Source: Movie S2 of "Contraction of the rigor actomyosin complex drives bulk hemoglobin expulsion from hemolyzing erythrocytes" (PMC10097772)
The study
The authues apply one electric pulse (3.5 kV/cm, 40 µs) to freshly drawn human red blood cells suspended in isotonic sorbitol solution. The pulse makes the membrane permeable to small solutes and is used to trigger hemolysis (release of hemoglobin). They film single cells at high speed and track their position and projected area.

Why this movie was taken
It shows individual examples of cells during hemolysis and accompanies a figure with three examples. Three separate fields are side by side, numbered 1 (red), 2 (green) and 3 (blue). Cells are unlabelled and seen in transmitted light, probably phase contrast; no marker is used. Contrast depends on the refractile, hemoglobin-rich cytoplasm. No drug treatment is indicated. The printed clock, at upper right, runs from 0.00 to 7.97 s over 120 frames (about 0.07 s per frame). Whether zero is the moment of the pulse, and where the electrodes lie, is not stated. Scale bars are probably 5 µm, as in the matching figure. The dark object in panel 1 is not identified.

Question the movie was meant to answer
How do the position, size, shape and contrast of individual cells change over time, if at all, and do cells differ?

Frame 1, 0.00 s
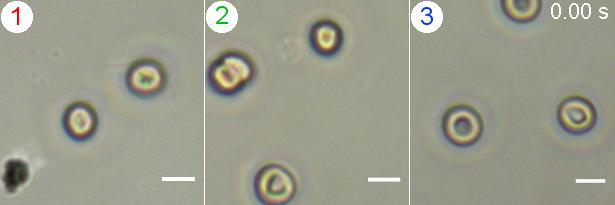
Human red cells have no nucleus or organelles: each is a concentrated hemoglobin solution inside a lipid bilayer braced by a spectrin-actin network. Normally the membrane holds back cations, and the Na⁺/K⁺ pump offsets their slow leak, so hemoglobin's colloid osmotic pull does not swell the cell. For a cell this size, the pulse should induce well over 1 V across the membrane at the poles facing the electrodes, enough to open pores. Known work suggests that ions and sorbitol then cross while hemoglobin stays trapped, so water enters and the cell rounds up until its nearly inextensible membrane ruptures. The movie probes that last step, how hemoglobin leaves and whether its exit moves or reshapes the cell.

At clock zero the prominent cells still hold their hemoglobin, since each has a strongly refractile body with a sharp dark rim. Their shapes differ: the cell at the centre of panel 1 is compact and oval, about 5–6 µm across, whereas panel 3's are rounder, with central rings suggesting a remaining dimple or cup. Some may therefore be more swollen than others, though tilt or focus could contribute. A very faint outline beside the small cell in panel 2 may be an already emptied ghost. One frame cannot show whether leakage has begun.

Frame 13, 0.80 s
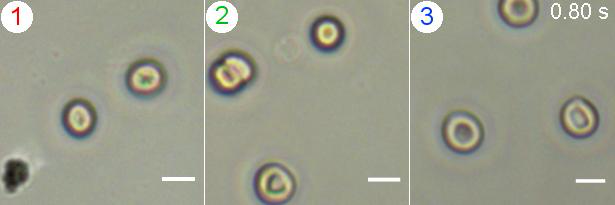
None of the cells has clearly emptied yet, since every dark rim and bright interior persists. The small cell in panel 2 is slowly becoming rounder: its short axis widens by about 4% while its long axis shortens by about 2%, so it is nearer to circular but not yet there. Water entry driven by trapped hemoglobin could do this by using up spare membrane, but a slow tilt of an oval cell would look similar.

Some cells also move. Panel 3's central cell shifts about 1.2 µm, mostly after 0.5 s. Brownian motion for a cell this size should give only about half that. Its right-hand neighbour and the cell at the field edge begin to shift partly the same way from about 0.7 s, so a shared flow is the simplest cause, although a push from escaping hemoglobin cannot be excluded. The small panel 2 cell drifts about 0.7 µm and panel 1's about 0.4 µm, the latter within thermal range. Panel 2's other intact cells barely move, which argues against strong flow there. The faint outline remains a stable, low-contrast ring, consistent with a ghost.

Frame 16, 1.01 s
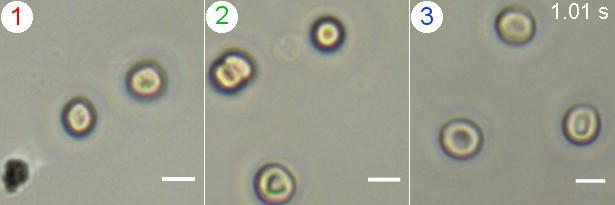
Some cells now begin to lose their dimples, probably because water is entering and flattening the folds while hemoglobin stays inside. In panel 3 the dark centre of the cell at the field edge fades and its interior becomes more even, yet its rim stays dark. In panel 1 the upper cell's dark, folded centre starts to brighten from 0.94 s, after staying constant until then, again with the rim kept. In a companion film of the same preparation most cells lose their dimples and drift together within about 0.2 s of the pulse, well before they empty. So the pulse may have come shortly before this moment. Tilt could contribute to each change.

The edge cell also moves about 3 µm toward the other two in 0.2 s, and each step is larger than the last. At this scale inertia is negligible, so quickening motion means the force on the cell, or the flow carrying it, is strengthening. Its two neighbours each move about 1.2 µm the same way at a steadier pace, and the right-hand one keeps turning, which makes a shared drift likely. The faster cell exceeds this drift, by uneven flow or by a push of its own; a leak is not needed, since it keeps its rim and shows no plume. Panel 2 shows no clear change.

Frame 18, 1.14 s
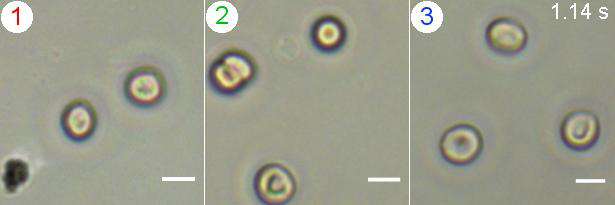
In panel 3, the edge cell is still carried or driven faster than its neighbours, but the drive has stopped growing: its last two steps are about 1.3 and 1.1 µm. The neighbours each move about 0.9 µm together, supporting shared drift. The edge cell's extra motion runs largely across that drift, so uniform flow cannot explain it. A lateral push would need only about 1 pN against viscous drag, but its rim has not paled at all and no plume is visible, so uneven flow is the likelier cause.

The cell also becomes more oval, with a short axis narrowing by about 6% while its long axis holds, and it keeps a faint central ring. Swelling should round it rather than narrow its outline, so it is probably tilting, and tilt must also contribute to its fading centre.

In panel 1, both cells now move the same way, by about 0.5 and 1 µm, beyond expected thermal motion, while the dark object stays put, probably stuck to the glass. Flow is the simplest explanation, since neither rim fades. The upper cell's dark centre keeps lightening, as expected if water entry continues to flatten its folds. Panel 2 shows no clear change.

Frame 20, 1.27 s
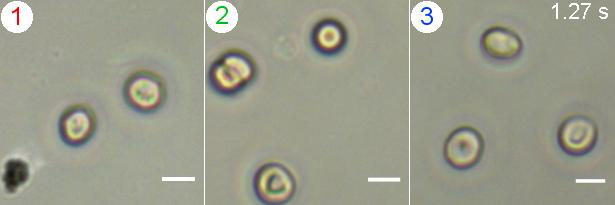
In panel 3, the edge cell's drive is now weakening: its steps shrink to about 1.0 and then 0.8 µm, so part of the extra force or local flow has gone. It has kept its distinct rim, so its burst of speed passed without obvious emptying. Its short axis narrows while its long axis holds, supporting a flattened cell tipping edge-on rather than a swelling one. The central cell also narrows across one axis, probably tilting too. Both neighbours continue in the common direction, but now converge slightly, so the flow is probably uneven. That strengthens flow as an alternative to a leak-driven push.

In panel 1, both cells drift about 0.7 µm together past the stationary dark object, fitting flow. The upper cell's dark centre is now brighter than the surrounding medium in most places and its outline widens slightly, so its folds are probably opening out as water enters, with no loss at the rim to suggest emptying.

In panel 2, the small round cell shifts about 0.4–0.6 µm in the last step alone, several times the thermal expectation, while its neighbours and the ghost hold nearly still. They may be stuck, and the small cell's contrast is unchanged, so a leak-driven push is only a possibility.

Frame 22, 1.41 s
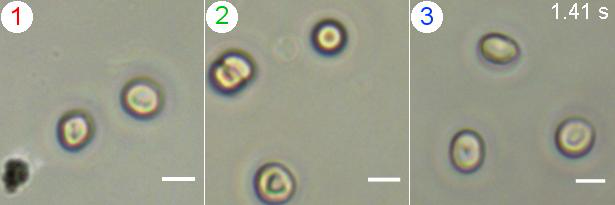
In panel 1, the upper cell has now largely lost its dark, folded centre: the core that began to lighten at 0.94 s is nearly uniform and bright, while the dark rim stays as strong as before. That fits water entering and smoothing the folds without hemoglobin yet escaping, although turning may help. The upper cell covers about 1.1 µm against 0.7 µm in the previous interval, and the central cell about 0.8 µm the same way, so their common direction still favours flow. The central cell keeps a mottled core. A very faint streak near the upper cell does not travel with it and was already there at the start, so it is a fixed background feature rather than escaped hemoglobin.

In panel 3, the edge cell's burst is over; it now drifts about 0.5 µm per frame, much like the central cell. The central cell narrows by about a tenth while its long axis holds, so it is probably tipping edge-on. It and its right-hand neighbour keep converging, consistent with uneven flow.

In panel 2, the small cell has essentially stopped, which argues against a sustained leak-driven push.

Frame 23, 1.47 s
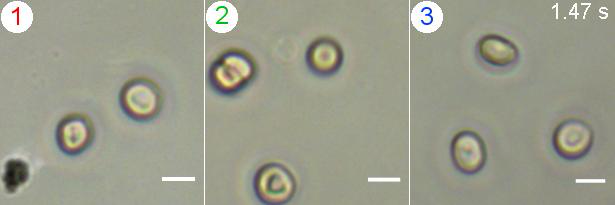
In panel 2, the small round cell has probably just ruptured and is being pushed by its own escaping hemoglobin. After almost stopping, it jumps about 3 µm in one 0.07 s step, while its neighbours and the nearby ghost stay put. That is about 45 µm/s and needs only 2–3 pN against viscous drag, so a brief outflow from the trailing side could supply it. In the same step the rim pales and the core dims, as expected if hemoglobin is leaving, though motion blur and defocus could also soften both. No plume is distinct, and the cell is far from empty. Its earlier pause argued against a sustained push, but not against this sudden one.

In panel 1, the central cell moves about 0.6 µm against 0.2 µm for its companion, so shared flow no longer fully explains its motion; uneven flow or a weak leak might. Panel 3's cells only drift slowly, with no clear loss of contrast.

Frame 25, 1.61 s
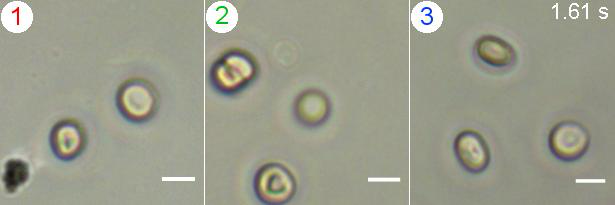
In panel 2, the small cell's drive is still building: successive steps of about 3.7 and 4.5 µm follow the earlier 3 µm jump, taking it to roughly 65 µm/s. With negligible inertia, the cell must be pushed continuously, so I correct my "brief outflow" to one lasting at least 0.2 s. Its neighbours and the ghost barely move, which excludes shared flow.

The cell's rim also fades at each step and its interior becomes flatter, while the neighbours stay sharp. Hemoglobin loss through a persistent pore is now the best explanation, though the cell leaving focus could contribute and no plume is distinct. Its outline stays about 5.6 µm wide, so the membrane has not visibly collapsed. Simple squeezing-out should shrink the cell; perhaps a hemoglobin gradient outside also pulls or pushes it.

In panel 1, the central cell moves 1.3 µm against its companion's 0.7 µm, without clear fading. Panel 3's cells only drift slowly.

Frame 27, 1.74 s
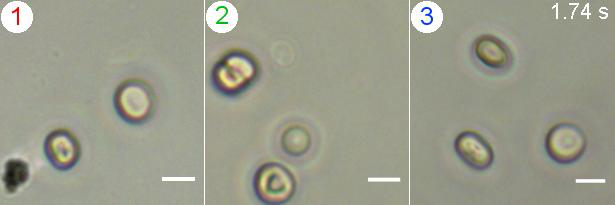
In panel 2, the leaking cell's push is now running down as its hemoglobin drains. Its steps shrink from 4.5 µm to about 3.7 and then 2.0 µm, roughly 30 µm/s at the end, while its neighbours stay put. Without inertia, slowing means a weaker drive, as expected when the hemoglobin gradient and membrane tension fall, though drag near the cell it approaches may add to it.

The rim and core keep paling. The dark rim also appears to narrow, from about 5.6 to 4.5 µm across, but at the same moment pale rings spread around the cell and the edge softens, as when a cell leaves focus. So this apparent narrowing is not good evidence of shrinkage, and the membrane may have kept its area while hemoglobin left through a pore.

In panel 1, the central cell moves 1.7 µm against its companion's 0.5 µm and in a different direction, weakening uniform flow, but it keeps its contrast. In panel 3, the cells drift slowly and one oval cell turns in place.

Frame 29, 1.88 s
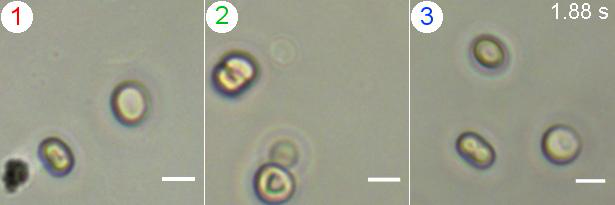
In panel 2, the leaking cell is probably near the end of its active push and has met an obstacle. Its steps shrink from 2.0 µm to about 1.5 and then 1.1 µm, roughly 17 µm/s at the end. It was already slowing before contact, so its drive was falling anyway. Now its edge overlaps its intact neighbour, and its last step runs more sideways, as if it were sliding round. The neighbour does not budge, so it is probably stuck to the glass. The leaking cell's rim and interior pale further toward ghost-like contrast, consistent with continuing hemoglobin loss.

In panel 1, the central cell also slows, from about 1.0 to 0.6 µm per step, nearing the dark object with its contrast kept; no leak is evident.

In panel 3, the upper cell starts to round: its short axis widens by about a tenth while its long axis shortens by about 5%. A tipping disc would keep its longest diameter, so water entry is probably using up spare membrane. The lower-left cell's core becomes two-lobed with a slight waist, suggesting a biconcave disc turning edge-on. That cell probably still has spare membrane and is not close to swelling-driven rupture.

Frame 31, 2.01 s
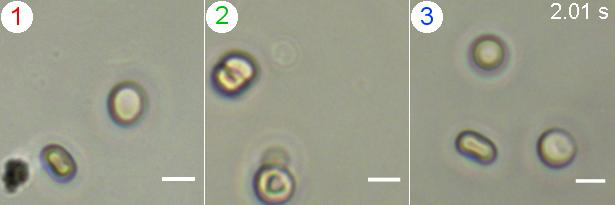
In panel 3, the upper cell reaches its roundest shape and is probably at its limit. It goes from oval to nearly circular in 0.13 s, its central ring disappears, and its long axis shortens as its short axis widens. A disc tipping onto its axis would keep its longest diameter, so swelling until the spare membrane is gone is the likelier cause, as in panel 2's cell before it leaked. Its dark rim already pales by about a third, so hemoglobin may be starting to escape, although softer focus could contribute. The lower-left cell's two-lobed core merges into a narrow bar as its outline lengthens, supporting a disc turning edge-on.

In panel 2, the leaking cell still has a weak drive, or is being steered by its neighbour. It covers about 0.7 and 0.8 µm in the last two steps, roughly 11 µm/s, so the rapid slowing has levelled off. Most of this motion runs sideways around the neighbour, and the increasing overlap suggests it is slipping over or under that cell. Its rim and interior are now close to ghost contrast, so most of its hemoglobin has probably gone, although the overlap hides its true size.

In panel 1, the central cell moves about 0.5 µm per step, now past the dark object rather than toward it. Its narrowing core suggests tilting, with no clear leak.

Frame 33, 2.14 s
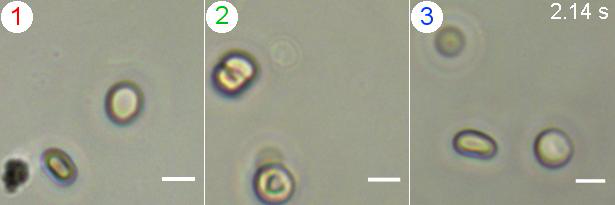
In panel 3, the upper cell has probably ruptured and is now being driven by escaping hemoglobin, repeating the sequence seen in panel 2. It jumps about 3.7 and then 3.2 µm in successive frames, roughly 50 µm/s, while its two neighbours move only about 0.3 µm per step, so shared flow cannot carry it. Its thick rim and bright core fade together, as expected if the refractile cytoplasm is draining. Widening concentric rings suggest it is also leaving focus, perhaps because the push has a vertical component, so not all the fading, nor the slightly smaller outline, need be hemoglobin loss. No plume is visible. It became round just before this burst, which fits swelling until the membrane failed.

In panel 2, the leaking cell keeps paling and slips sideways round its neighbour at only about 7 µm/s, so its drive is nearly spent. Panel 1's cells barely move and keep their contrast, and panel 3's lower-left cell just turns.

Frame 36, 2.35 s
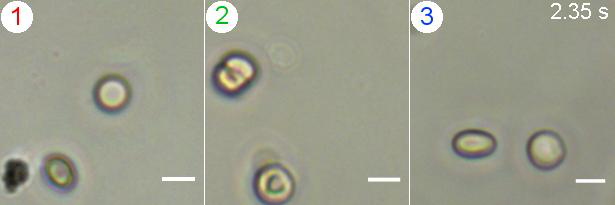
In panel 1, the upper cell, until now the steady companion, has probably reached its limit and begun to rupture. Over 2.14–2.28 s it stays put while its long axis shortens from about 6.6 to 6 µm, its short axis barely changes and its outline becomes circular. A disc that merely tipped would keep its longest diameter, so this is probably real swelling toward a sphere, which has the smallest outline for a given membrane area. It then jumps about 2.2 µm in one step, roughly 30 µm/s, while the lower cell barely moves, so shared flow cannot explain it. Its rim pales only slightly, so most hemoglobin is still inside. Rounding has now come before a jump in one cell of each panel, which fits swelling until spare membrane runs out.

In panel 3, the leaking cell keeps moving at about 3 µm per step, fading until it is lost beyond the label and field edge, so its final state cannot be seen. In panel 2, the nearly emptied cell slips further under or over its neighbour. Panel 1's lower cell widens its core, probably by tilting.

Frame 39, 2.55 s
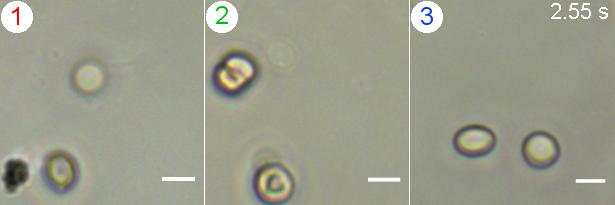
In panel 1, the upper cell is now emptying while its push runs down, which strengthens the rupture reading. Its steps go from 2.2 µm to about 1.6, 1.6 and then 1.1 µm, ending near 16 µm/s. The thick rim loses more than half its contrast, fading with each step, while the lower cell and dark object stay sharp and nearly in place. Defocus may add to the fading, but hemoglobin loss best explains it.

The outline remains about 6 µm wide. A lipid membrane tolerates only a few percent stretch, so its recoil could squeeze out only a small part of the contents. Most hemoglobin is therefore probably leaving by diffusion through a lasting pore, and its gradient may help drive the cell.

In panel 3, both remaining cells seem to be swelling. The oval cell's short axis widens by about a tenth as its long axis shortens by about 5%. The right-hand cell loses the last of its central marking while its round outline contracts slightly in every direction, as a disc does on becoming a sphere of the same membrane area. Both keep their rims. In panel 2, the nearly emptied cell has essentially stopped.

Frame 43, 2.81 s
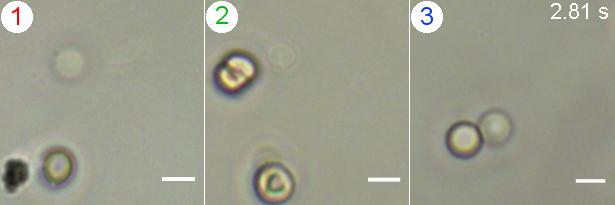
The right-hand cell in panel 3 has now probably ruptured, while its oval neighbour takes up its last spare membrane. The ruptured cell sits still and circular until 2.61 s, then steps about 2.2, 3.9 and 2.7 µm, veering round the oval cell on meeting it. Its rim starts fading with the first step, yet its outline stays near 6.4 µm, supporting hemoglobin loss through a pore rather than squeezing-out.

The oval cell goes from about 7.2 × 5.5 to 6.4 × 6.4 µm with its rim still dark. A simple disc tipping would not shorten its long axis, so real rounding by swelling is favoured, though tumbling of a less regular shape remains possible. Rounding starts before contact, so the collision did not cause it. The oval cell shifts about 0.7 µm per step as the other arrives, probably shoved by it or the fluid ahead of it.

Panel 1's upper cell, nearly ghost-like, moves about 3.9 µm in total, half of it in the first step, then slows. Panel 2 is essentially unchanged.

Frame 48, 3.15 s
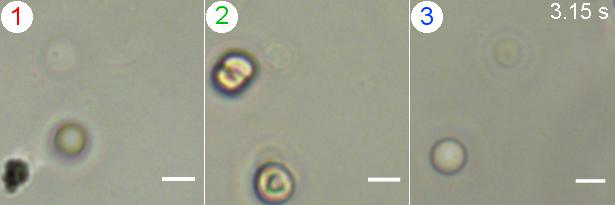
In panel 3, the formerly oval cell is now probably leaking too, but more gently than the others. After its neighbour pulls clear, it keeps moving at a steady 0.7–0.9 µm per step, about 12 µm/s, while its rim thins and pales and its outline stays circular and about 6.2 µm wide. Its continued motion means that being shoved, my earlier explanation, cannot be the main cause. A smaller pore could give this slower emptying and weaker push, though fluid stirred by the departing cell may have helped at first. That departing cell slows from about 3.8 to 1.7 µm per step as it fades, its drive running down; widening rings show that defocus adds to the fading.

In panel 1, the lower cell stays nearly still and becomes rounder, then jumps about 4 µm in the last step, roughly 60 µm/s. Its rim blurs and pales at once, so rupture is likely, although motion blur contributes and no plume is distinct. The upper ghost only drifts. Panel 2's two dark-rimmed cells remain intact, showing how widely rupture time varies.

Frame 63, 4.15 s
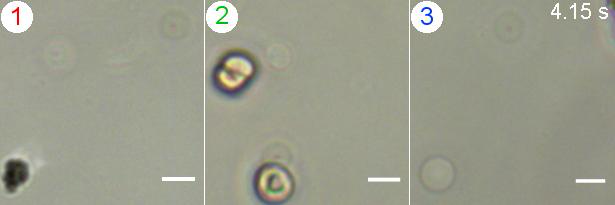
In panel 1, the lower cell has now ruptured and emptied almost completely, ending in a faint ghost. Its drive first rises: the step after the initial jump is about 5.6 µm, roughly 84 µm/s and the fastest seen here. It covers about 13 µm in 0.2 s, then slows to about 40, 20, 7 and finally 3 µm/s. Its rim and interior fade in parallel, and it still fades once nearly still, so motion blur cannot be the cause; its narrowing dark ring comes with spreading halos and is probably defocus. Drive and hemoglobin running down together suggest that the outflow, or the gradient it creates, powers the motion. Its nearly straight path suggests a single lasting hole, probably micrometre-sized to empty this fast. A companion film of another cell at higher speed shows hemoglobin leaving as a plume from one spot on the trailing side, which supports this, though no plume can be resolved here.

In panel 3, the lower cell fades to a ghost in reasonable focus with an outline that stays near 6 µm, the cleanest evidence here for hemoglobin loss without marked shrinkage. It slows from about 7 to 3 µm/s, and the upper cell also nearly stops. Panel 2's dark-rimmed cells remain intact.

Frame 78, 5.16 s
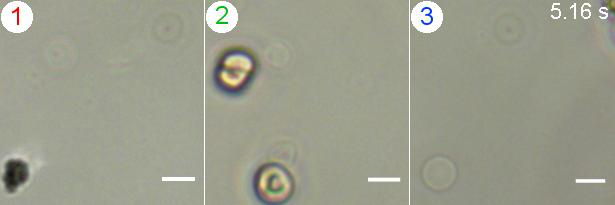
The system is now mostly at rest: once the cells have emptied, nothing is left to push them. Panel 1's upper right ghost covers only about 1 µm in this second and its companion about 0.4 µm, against tens of µm/s during rupture. Panel 3's lower ghost shifts about 0.3 µm. These are at or within a few times thermal motion, so slow residual flow suffices.

The ghosts do not all keep their shape. Panel 3's lower ghost stays circular, about 6 µm wide, so its membrane and spectrin skeleton survive losing the hemoglobin without collapsing. Panel 2's ghost was still rounded at 4.15 s, but as it slides about 0.8 µm along its neighbour its outline becomes lopsided and drawn out to one side. A membrane with no internal pressure can fold easily, and sticking to the neighbour or the glass may be pulling it.

Panel 2's two dark-rimmed cells keep their hemoglobin. The upper one turns by about 13°, its long axis swinging upright while its length and width do not change. So it is probably just rotating, and it has not become round, so it probably still has spare membrane.

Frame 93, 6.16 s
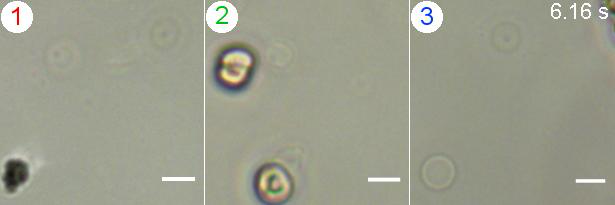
The system stays at rest, and neither of panel 2's intact cells changes visibly in size. The upper one keeps its dark rim and the bar between its lobes; its long axis swings a few degrees further upright and it shifts about 0.5 µm, which slow turning explains. The lower cell keeps its C-shaped core, so neither shows progress toward rupture. They may have been permeabilised less, since the voltage induced by the pulse depends on cell size and orientation, or they may simply be late.

In panel 2 the emptied cell keeps losing its round shape: its outline narrows to a wedge with a point away from the neighbour and lines appear inside it. With no hemoglobin left to hold it open, its membrane is probably folding, perhaps where it sticks to the neighbour or the glass, although it is seen beside a bright cell's halo.

The other ghosts remain faint and have no sustained drive. The upper ghosts in panels 1 and 3 move about 1.0 and 1.7 µm in the second, a few times thermal motion at most, so weak residual flow is enough. Panel 3's lower ghost barely moves and keeps its circular outline, about 6 µm wide, so this emptied membrane shows no delayed shrinkage or breakup.

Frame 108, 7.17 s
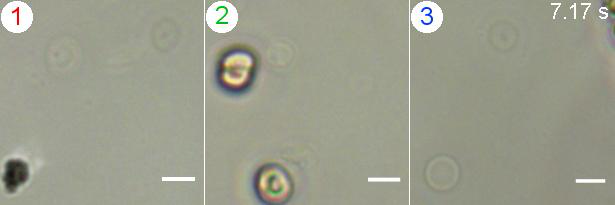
The system is still at rest: no cell ruptures in this second, and the free ghosts now move only by about as much as thermal jostling predicts. Panel 3's lower ghost shifts about 0.7 µm, while the upper one moves only about 0.2 µm, so Brownian motion explains this better than the shared residual flow I suggested before. Panel 1's ghosts barely move. The lower ghost in panel 3 keeps its circular outline at the same size, so its membrane still holds together without hemoglobin.

Panel 2's emptied cell has lost its closed, round outline. It is now a low, irregular shape with crumpled lines, beside the neighbour it ran into. Its membrane has probably folded or collapsed there, so an emptied red cell need not stay spherical; whether it has also torn cannot be seen.

Both intact cells in panel 2 keep their dark rims and internal patterns, the upper one its two lobes and bar, the lower one its C-shaped core. Neither rounds, so there is no sign of approaching rupture. The upper cell again shifts about 0.4 µm while the ghost beside it stays nearly still, so it is probably not firmly stuck. That small movement without fading needs no leak.

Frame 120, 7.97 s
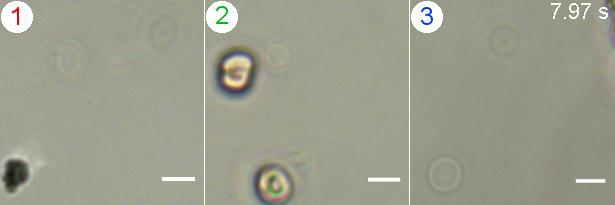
The system ends at rest: no cell ruptures in this last interval, and the ghosts have no sustained drive. The left ghost in panel 1 shifts about 1 µm, roughly twice the thermal expectation, while the other ghosts move by 0.9 µm or less. The same ghost also narrows from nearly circular to oval from about 7.4 s. A sphere looks round from every side, so this ghost has probably relaxed into a flatter or folded shape after rupture and is now tilting, though its outline is very faint. Panel 2's emptied cell stays a crumpled, flattened remnant beside its neighbour, whereas panel 3's lower ghost stays circular. So the emptied cells differ in how far their membranes fold.

In panel 2, the upper intact cell's two bright lobes join along one side by about 7.4 s, leaving a C-shaped core like its neighbour's. Its outline and dark rim hold while it keeps turning, so rotation is likelier than swelling. Both cells keep their hemoglobin to the end, so whether they are weakly permeabilised or merely late remains open.

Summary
A human red cell is a concentrated hemoglobin solution in a nearly inextensible membrane. Electropores are known to admit small solutes while retaining hemoglobin, so water enters until the membrane fails. Here the sequence fits that. From about 0.7–1.0 s cells in panels 1 and 3 drift, turn and begin to lose their dimples with rims intact. In a companion film this follows within about 0.2 s of the pulse. They then become round, most clearly by shortening their long axis, and suddenly move and lose contrast.

Panel 2's small cell goes first, at about 1.47 s, reaching roughly 65 µm/s. Panel 3's upper cell follows at about 2.1 s, panel 1's upper cell at 2.35 s, panel 3's right-hand cell at about 2.7 s, its lower cell from about 2.8 s and panel 1's lower cell at about 3.1 s, peaking near 84 µm/s. Most slow as they fade, so escaping hemoglobin probably powers the motion. Panel 3's upper cell leaves view before its final state is visible. By 4.15 s the remaining emptied cells are ghosts, later moving mainly by weak flow or thermal jostling; panel 2's crumples. Panel 2's two other cells keep their hemoglobin to 7.97 s.

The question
The movie answers it largely. Position and contrast are clearest: individual cells start moving while neighbours barely move, and fade as they travel (1.47–1.88, 2.14–2.81 and 3.15–4.15 s). Most move fast and then slow; panel 3's lower cell stays near 12 µm/s before slowing. Rounding comes first. Several cells shorten their long axis as they round (panel 1's upper cell at 2.14–2.28 s, panel 3's upper cell at 1.74–2.01 s, its lower cell at 2.3–2.8 s), which tilting a disc cannot do. Size shows no common collapse during emptying: panel 3's lower cell and panel 1's upper cell stay about 6 µm wide, and the apparent narrowing of panel 2's small cell and panel 1's lower cell comes with defocus. Cells clearly differ in timing, speed and fate. No plume is distinct here, but a faster companion film of another cell shows hemoglobin leaving as a plume from one spot on the trailing side, so leakage is the likely source of the push.

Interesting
1. Motion often weakens as contrast falls, without consistent shrinkage. The push may come from a hemoglobin gradient as well as a pressure-driven jet. I am fairly confident that leakage drives it, but unsure how. Hemoglobin-absorption imaging near 415 nm with tracer beads could map the outflow, and adding hemoglobin outside should weaken a gradient drive.

2. Panel 3's lower cell goes from a narrow, bar-like profile at 2.01 s to a circular outline by 2.81 s, then leaks more gently than the others. The final volume gain may be rapid and its pore small. Confidence in the swelling is moderate, since the long axis shortens, but low for the pore. Holographic volume imaging would follow swelling, and graded dextrans could size the pores.

3. Emptied membranes differ. Panel 3's lower ghost stays circular to the end, panel 1's left ghost becomes oval from about 7.4 s, and panel 2's, after touching an intact cell, grows lopsided from about 4.8 s and is crumpled by about 6.5 s. Folding at a contact or incomplete resealing could explain this. Confidence is moderate for the shapes, low for the cause. Membrane dye, and fluorescent dextran added at successive times, would test shape and resealing.

